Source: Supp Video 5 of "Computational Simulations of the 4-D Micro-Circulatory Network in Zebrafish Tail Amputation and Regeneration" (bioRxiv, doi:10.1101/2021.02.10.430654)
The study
The authors cut the tail of zebrafish embryos at 4 days post fertilization, about 100 µm from the distal end, image the small vessels and the blood flow over the next 3 days, and build computer flow models to estimate flow rate and wall shear stress.

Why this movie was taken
It is part of the day-by-day record of circulation after amputation. The printed labels read "2 dpa" (2 days post amputation), "dsRed" and "Tail Amputation", with a vertical arrow at the cut site on the right. The line is Tg(fli1:eGFP; Gata1:ds-red); only dsRed, which marks blood cells (mostly erythrocytes), is shown, as white on black. The vessel-wall eGFP is not shown. Single panel. The methods describe blood-cell imaging on an inverted microscope with a CCD camera, and 20 frames per second for velocity analysis; whether this file plays at that rate is unsure. It has 1500 frames. No clock or scale bar is visible in the supplied frames. Individual vessels are not labelled.

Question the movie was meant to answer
Where, and in which directions, do blood cells move in the tail near the cut at 2 days post amputation?

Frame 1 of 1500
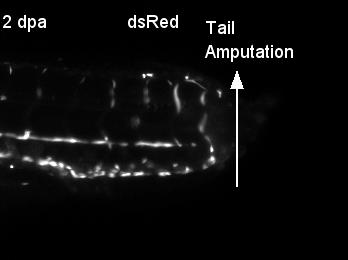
In this roughly six-day-old zebrafish tail, the heart drives blood cells through vessels that must return them before the amputated end. Normally the dorsal aorta carries blood tailward and the caudal vein returns it headward. Intersegmental vessels climb between the muscle segments, arterial ones feeding the dorsal longitudinal vessel and venous ones draining it. Amputation removes the distal turn from artery to vein, so the movie asks which routes now carry cells, and in which direction.

Gata1-driven dsRed marks the blood cells and not the vessel walls, so a dark stretch may be an empty vessel or no vessel at all. Two days after the cut, cells fill the probable aorta in long streaks, likely smeared by fast flow during the exposure, but this signal thins out short of the stump. The ventral vein holds more discrete cells, consistent with slower flow; rounded ones just above it may be lodged in the caudal venous plexus, a blood-forming niche at this age. Cells also occupy several intersegmental vessels and dorsal segments. Nearest the wound, they trace a curved path from the dorsal side down to the vein, possibly a detour around the lost tip. One frame cannot show direction or confirm flow.

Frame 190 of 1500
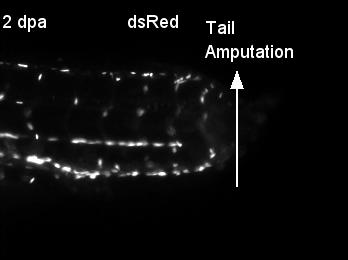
Blood circulates right up to the stump, and frame by frame its direction can be followed. Cells move tailward in the aorta, climb the most distal intersegmental vessel, cross the dorsal arch and descend the terminal vessel to the ventral vein, which returns them headward in steps about half as long as the aorta's. This is the detour around the missing tip. Aortic and distal-vessel cells alternate between streaks and beads about every 26 frames, as expected if each heartbeat speeds the cells enough to smear them.

Most cells turn upward at the aorta's usual end, but three creep on along a thin line to the terminal vessel, so a narrow direct artery-to-vein link is probably open. Blurred, probably deeper cells sink beside the distal vessel and pass below the aorta, marking an overlapping vein. Beyond the arch, cells enter a small side loop, pause at its wound end and return to the terminal vessel.

Farther headward, a single-file train descends past the aortic level to the vein, so that vessel is venous. The train is mostly gone by now and the terminal vessel is sparser, suggesting intermittent cell supply rather than vessel loss.

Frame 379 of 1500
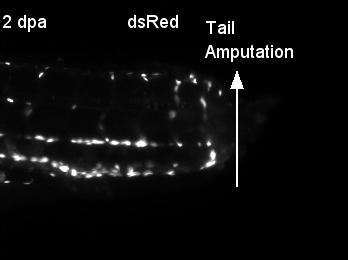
The aorta delivers blood in pulses up the most distal intersegmental vessel, and each pulse passes on around the lost tip. The vessel repeatedly becomes one continuous smear from the aorta's end to the dorsal arch, then holds separate cells again, as expected if a heartbeat drives cells fast through it and they then slow. Cells leaving the arch move down the terminal vessel, which also smears and now carries a cluster at its bend into the vein, so its earlier sparseness was intermittent supply.

Farther headward, the vessel that carried the descending train still drains: its cells slide down, cross the aortic level and continue to the vein. Oblique streaks where it meets the aorta are mostly these cells passing across it. In the vessel between this vein and the detour, some cells climb while blurred ones sink, so an arterial and a venous vessel probably overlap in projection.

Two cells have moved woundward beyond the aorta's usual end. The first has now reached the terminal vessel and the second follows, which supports a narrow direct artery-to-vein link carrying few cells. Cells also keep rounding the side loop beyond the arch and returning.

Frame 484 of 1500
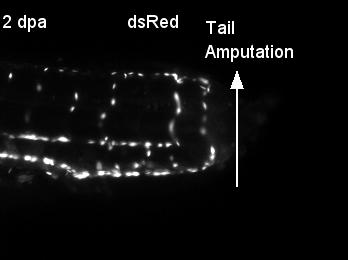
Blood loops up the most distal intersegmental vessel, over the dorsal arch and down the terminal vessel, once per heartbeat. Around frame 394 a smear fills the distal vessel from the aorta's end to the arch; within a few images its cells separate, others descend the terminal vessel, and they gather at the bend into the vein. By now the distal vessel has refilled.

Part of the blood takes a headward branch: cells move headward along the dorsal vessel and turn down a more proximal intersegmental vessel as a beaded train. They line up above and below the aortic level because they pass it on their way to the vein, so this branch is venous. In the next vessel tailward, single cells climb from the aorta while others sink, again suggesting an artery and a vein that overlap in projection.

The direct artery-to-vein link is used but rarely: one cell finishes its passage from the aorta's end to the terminal vessel early on, and another crosses at about 436 to 454. Blurred cells beside the distal vessel sink past aortic level, so a deeper vein there also drains the dorsal side close to the cut.

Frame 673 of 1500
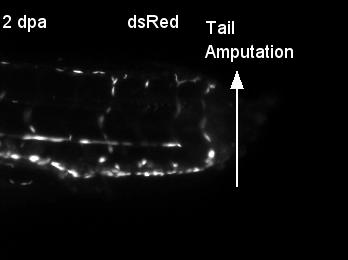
The headward branch keeps draining blood from the dorsal vessel to the caudal vein. Its cells descend, cross the aortic level and slow below it, and elongated smears that bridge the stretch between aorta and vein are groups of these cells. In the next vessel tailward, sharp and blurred cells travel in opposite directions past each other, so its ambiguity comes from an arterial and a venous vessel lying at different depths.

Several rounded cells just above the vein stay in place in every image while neighbouring streams change, so they are probably held in the caudal venous plexus, by adhesion or as resident blood-forming cells.

The detour near the cut stays open but is fed unevenly: the distal vessel is faint now, despite aortic streaks that suggest a fast phase. Two cells cross completely from the aorta's end to the terminal vessel, one at about 565 to 580 and a fainter one at about 613 to 645, so the direct link is open but carries a minor share. A deeper vein beside the distal vessel also carries blurred cells down past the aorta, a further outlet close to the stump.

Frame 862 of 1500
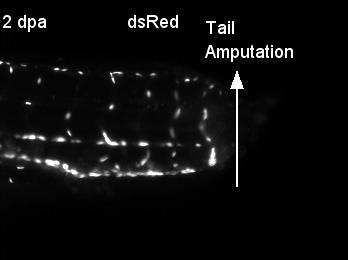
Blood is still delivered to the stump in bursts, one per heartbeat, while segmental vessels headward of the detour return part of it to the vein. The distal vessel fills from the aorta's end, loses cells from its lower part as they pass over the arch, then smears again. It now holds separate cells, while the terminal vessel carries a fresh cluster just above the vein.

The headward branch receives cells that turn the corner from the dorsal vessel. A thick train slides down it, and the bright hook now at aortic level is that train crossing the aorta on its way to the vein. Earlier, a blurred cell rose from the aorta at the same place, so a deeper artery probably overlaps this vein. The next vessel tailward is likewise double: blurred cells sink from its upper part toward the aorta, then one sharp cell climbs as others pass below the aorta to the vein.

One cell crosses the direct link to the terminal vessel at about 738 to 760, and another is now partway across. The side loop beyond the arch is also perfused: cells reach its wound end and come back to the terminal vessel.

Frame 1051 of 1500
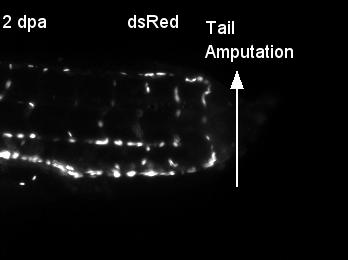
Blood pumped up the distal vessel splits when it reaches the dorsal side, part going over the arch toward the stump and part turning headward. Smears fill this vessel at successive heartbeats and extend both ways along the dorsal vessel, after which separate cells can be followed in both directions.

The headward share drains through overlapping veins. Blurred cells leave the dorsal vessel beside the distal vessel's top and sink past aortic level, and others sink in the vessel just headward of the detour, where sharp cells also climb from the aorta. The headward branch repeatedly carries cells below aortic level and into the vein. Blurred and sharp cells that lie close together are therefore probably in left and right vessels at different depths.

The cell that was partway along the direct link reaches the terminal vessel, and another crosses at about 955 to 980. Beyond the arch, cells travel to the wound end of the small side loop, often pause there, and return to the terminal vessel, so the loop carries blood through. dsRed cannot show whether it is new growth.

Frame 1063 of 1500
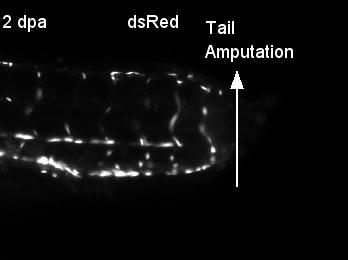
The circuit's direction is especially clear over this single beat. Aortic beads advance tailward, taking longer steps and then smearing as a heartbeat probably accelerates them, while clumps in the ventral vein drift headward more slowly. Cells in the most distal intersegmental vessel climb, and those in the terminal vessel descend to the vein, so the detour runs up, over and down.

The headward branch is venous: cells slide down it past aortic level, and a train moving headward along the dorsal vessel hooks into its top. Farther headward, one cell rises from the aorta to the dorsal side in an arterial vessel, beside a venous one whose cells descend. In the vessel just headward of the detour, a cell in the upper part finishes rising while others sink below the aorta, consistent with an overlapping artery and vein. Below the distal vessel's base, cells also sink toward the ventral vein, the lower end of the deeper vein there.

One cell edges woundward beyond the arch and now reaches the wound end of the small side loop.

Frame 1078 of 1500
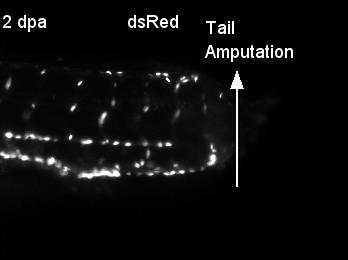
The heart is probably between beats, and the network slows without reversing. Aortic cells sharpen from streaks into beads and take shorter tailward steps, while vein clumps keep drifting headward.

The vessel just headward of the detour is arterial in its upper part: one cell leaves the aorta and climbs. Below the aorta, another cell creeps toward the vein, so an arterial and a venous vessel overlap here, probably at different depths. In the next two vessels headward, cells descend the venous branch and rise in the arterial one, where a new cell has just entered.

The detour's split is directly supported, as one cell travels headward from the distal vessel's top almost to the venous branch while others gather along the arch. The distal vessel's lower part empties, and cells bunch at the terminal bend, barely advancing. The woundward cell is parked at the tip of the side loop. Earlier cells paused there and then moved on, so the pause probably reflects a weak pressure drop along a small loop rather than a blind end.

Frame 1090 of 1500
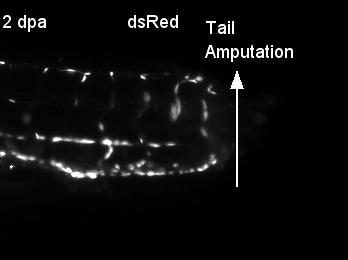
A new heartbeat is probably driving blood through the detour. Aortic beads stretch into streaks, and a smear fills the distal vessel from the aorta's end, while cells already in the arch round its bend and descend the terminal vessel. Cells bunched at its base spread into a train moving headward along the vein. Venous clumps streak less, as expected of a wider, damped vessel.

Beside the distal vessel, a second vessel is draining: a cell turns off the dorsal vessel just headward of the distal vessel's top, then becomes a large blurred cluster that sinks as the sharp smear rises past it. This is a deeper vein overlapping the detour's artery, so some blood returns without reaching the arch.

In the headward branch, one cell slides down, crosses aortic level and curves toward the vein, while in the arterial vessels on either side cells climb to the dorsal vessel, whose cells move headward. Rounded cells above the vein hold position through this surge, strengthening the idea that they are retained.

The woundward cell leaves the loop's tip and moves along the other limb toward the terminal vessel, so this is a through-loop.

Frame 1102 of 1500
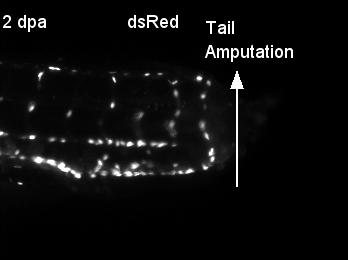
The beat's push is fading, and the network slows without reversing. One aortic cell keeps moving tailward in progressively shorter steps, while the streaks sharpen into closely spaced beads. The detour stays perfused: sharp cells climb its distal vessel while descending cells again gather at the terminal bend. The blurred cells beside the distal vessel's lower half move the other way, sinking slowly in the overlapping vein.

The headward branch drains steadily. Its curved smear resolves into two cells creeping toward the vein, while a third crosses aortic level behind them and a fourth descends from the dorsal vessel. Just headward, a new cell leaves the aorta and climbs. Beyond that, cells turn down from the dorsal vessel and others pass below the aorta, marking another venous outlet. The detour's headward share is therefore probably returned through several vessels.

Just headward of the detour, one cell climbs while a blurred one descends, again showing two vessels at different depths. Beyond the arch, the cell from the side loop completes its return and joins the terminal vessel.

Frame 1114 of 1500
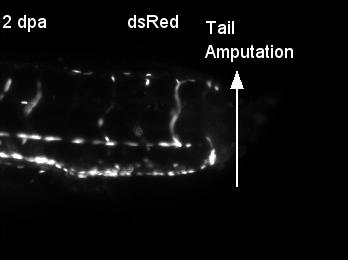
A new heartbeat probably drives this surge. Aortic beads stretch into streaks, and a smear advances up the distal vessel, first from the aorta's end to mid-height and then to its top and onto the arch, giving the clearest view so far of this feeder filling from below. The terminal vessel has not yet received that blood: its upper part empties while earlier cells pack at the bend.

Return routes work in parallel. The headward branch's two creeping cells merge into the vein, and its next cell reaches aortic level. In the farther venous outlet, a blurred cell sinks to the aorta while cells behind it smear. Between these two veins, the arterial cell speeds up and joins the dorsal vessel.

Just headward of the detour, a sharp cell climbs to the top as a blurred one sinks, strengthening the two-vessel reading. Beyond the farther outlet, one sharp cell drifts headward at mid-height, possibly in a small longitudinal branch. Two cells also lie woundward of the arch, showing that the side loop is still supplied.

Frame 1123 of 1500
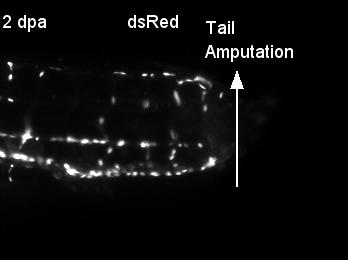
The pulse that filled the distal vessel now passes over the dorsal arch: its smear leaves the lower vessel and brightens the arch, then separate cells descend the terminal vessel. Aortic beads sharpen and their tailward steps shorten, so the push is probably fading.

Venous drainage follows. In the farther outlet, a blurred train sinks to aortic level and sends a tail toward the vein, while another cell moves headward along the dorsal vessel and turns down behind it. Cells in the headward branch descend in shortening steps. Just headward of the detour, a cell blurs as it descends from the top, suggesting that this vein dives deeper.

Near the cut, two small routes are active at once. One cell creeps woundward along the direct artery-to-vein link, with another entering behind it. Cells below the distal vessel's base are separate from these: they sink toward the vein at the lower end of the overlapping vein, where the blurred cells from the last two beats arrive.

Beyond the arch, one cell joins the terminal vessel, and another slows at the side loop's wound end, where cells usually pause before returning.

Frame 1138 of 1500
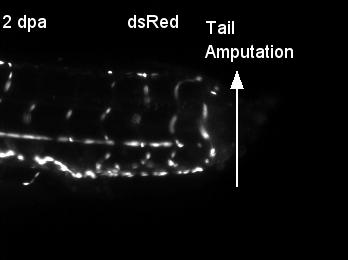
A new heartbeat probably begins late in this interval: aortic beads lengthen into a streak headward first, and the distal vessel then smears from its lower half to the arch. The terminal vessel is still passing on the previous pulse. Its separate cells stretch as they descend, and the cluster at the bend disperses into the vein.

The farther venous outlet empties its train past the aorta and into the vein, completing that drainage path. An arterial cell then seems to climb past a blurred descending one there, so two vessels probably overlap. Just headward of the detour, more cells turn down from the dorsal vessel behind the sinking blurred cell, confirming venous drainage. Cells below the distal vessel's base likewise settle toward the vein.

Beyond the aorta's usual end, one cell completes the slow crossing to the terminal vessel and another is partway behind it, so the direct link does connect artery to vein. The cell that had slowed in the side loop moves on along its other limb toward the terminal vessel, as expected of a through-loop.

Beneath the vein, cells descend, turn tailward and then rise, tracing a small ventral loop.

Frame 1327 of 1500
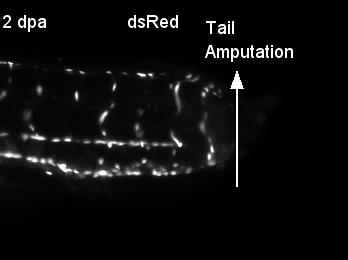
The circuit keeps its routes and directions over about seven more heartbeats, with blood reaching the stump in pulses. The distal vessel alternates between separate cells and a continuous smear rising from the aorta's end to the arch, and the terminal vessel empties and refills in turn. By now the smear has split into an upper streak and a new one at the base, as expected if a second bolus is entering, and cells again line the terminal vessel.

The direct artery-to-vein link stays open: the cell left partway completes its passage, and at least four more cross, most of them far more slowly than cells in the aorta. Beyond the arch, cells keep entering the side loop, pausing at its wound end and returning to the terminal vessel. Several now occupy it together.

Blurred cells go on sinking beside the distal vessel and reappear below its base, so the overlapping vein drains the dorsal side throughout. The headward branch carries trains across aortic level to the vein, while just headward of the detour cells both climb and sink. The small ventral loop repeatedly holds cells.

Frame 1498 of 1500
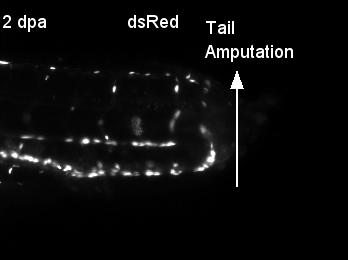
Two days after the cut, the shortened circuit is still working at the end of the record. Blood keeps entering the most distal intersegmental vessel in boluses, one per heartbeat: smears give way to cells rounding into the arch, and by now stretched cells fill the lower half again. The terminal vessel almost empties as the arch fills, then refills, and its cells now pack around the bend into the vein.

The headward branch carries descending cells almost continuously, so it is a steady drain. The overlapping artery and vein just headward of the detour are supplied irregularly: a long train gives way to near emptiness, then a few blurred, deeper cells sink from the dorsal vessel.

The side loop fills, clears and refills, and its cells pass through to the terminal vessel rather than staying trapped. Four cells cross from the aorta's end to the terminal vessel, the last at about 1471 to 1492, so the direct link is real but carries a small share. Several rounded cells above the vein stay in place throughout, supporting retention in the venous plexus.

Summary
At 2 days post amputation, the heart still drives blood to within a short distance of the cut through a shortened circuit. No clock is shown and playback rate is uncertain, so times are frame numbers. Aortic cells move tailward and turn from beads to streaks about every 26 frames, some 58 times in all, as expected of heartbeats (about 140 per minute if the distinct images were taken at 20 per second). At the aorta's usual end, most cells turn up the most distal intersegmental vessel, which smears with each beat (1063, 1087, 1114, 1138). Some cross the arch, descend the terminal vessel and gather at its bend before entering the vein. Others turn headward dorsally and drain through venous segmental vessels, including a deeper one overlapping the distal vessel (1084–1102). Vein cells move headward in steps about half as long as aortic ones. The same routes and directions persist from 1 to 1498, with uneven cell supply and no lasting loss. The record is too short to show regrowth.

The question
The movie answers this well for routes that carry cells. Cells move tailward in the aorta, up the distal vessel, over the arch, down the terminal vessel and headward in the vein. Dorsal flow is headward, descending through the headward branch and a farther outlet, with ascent in an arterial vessel between them. At several levels near the cut, climbing and sinking cells overlap, probably in arteries and veins at different depths. Two small routes are also directional. About twenty cells creep woundward from the aorta's end to the terminal vessel (for example 361–380, 1108–1135), a narrow direct artery-to-vein link. Cells also round a side loop woundward of the arch and return to the terminal vessel (1063–1096), so it carries blood through. Vessels without blood cells stay invisible, because the walls are not shown.

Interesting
1. Cells repeatedly pack at the terminal bend (1078, 1114, 1498), then disperse. The cell-filled channel is wider there than in the terminal vessel, and cells slow as they pass into the vein, so crowding in a wider, slower channel may suffice. Resistance downstream remains possible. Measuring eGFP lumen diameter and cell speed together would test this.

2. The side loop and the direct link carry few cells, slowly; loop cells often pause at the wound end (1066–1084). Through-flow in both is secure, their origin is not. The companion 1-day movie shows no such side loop and the 3-day movie a longer one past the cut, so growth is plausible, though these may be different fish. In related work, amputation is followed by a new loop between the dorsal vessel and the vein (PMC8971683). Following one fish's eGFP vessels from the cut onward would distinguish new from surviving vessels.

3. Several rounded cells above the vein hold position in every image. They could be resident blood-forming cells or adherent blood cells in the venous plexus. Similar stationary cells sit there in the unamputated companion movie, so injury is not required. Retention is clear, identity unknown. Three-dimensional imaging with stem-cell and leukocyte reporters would test it.

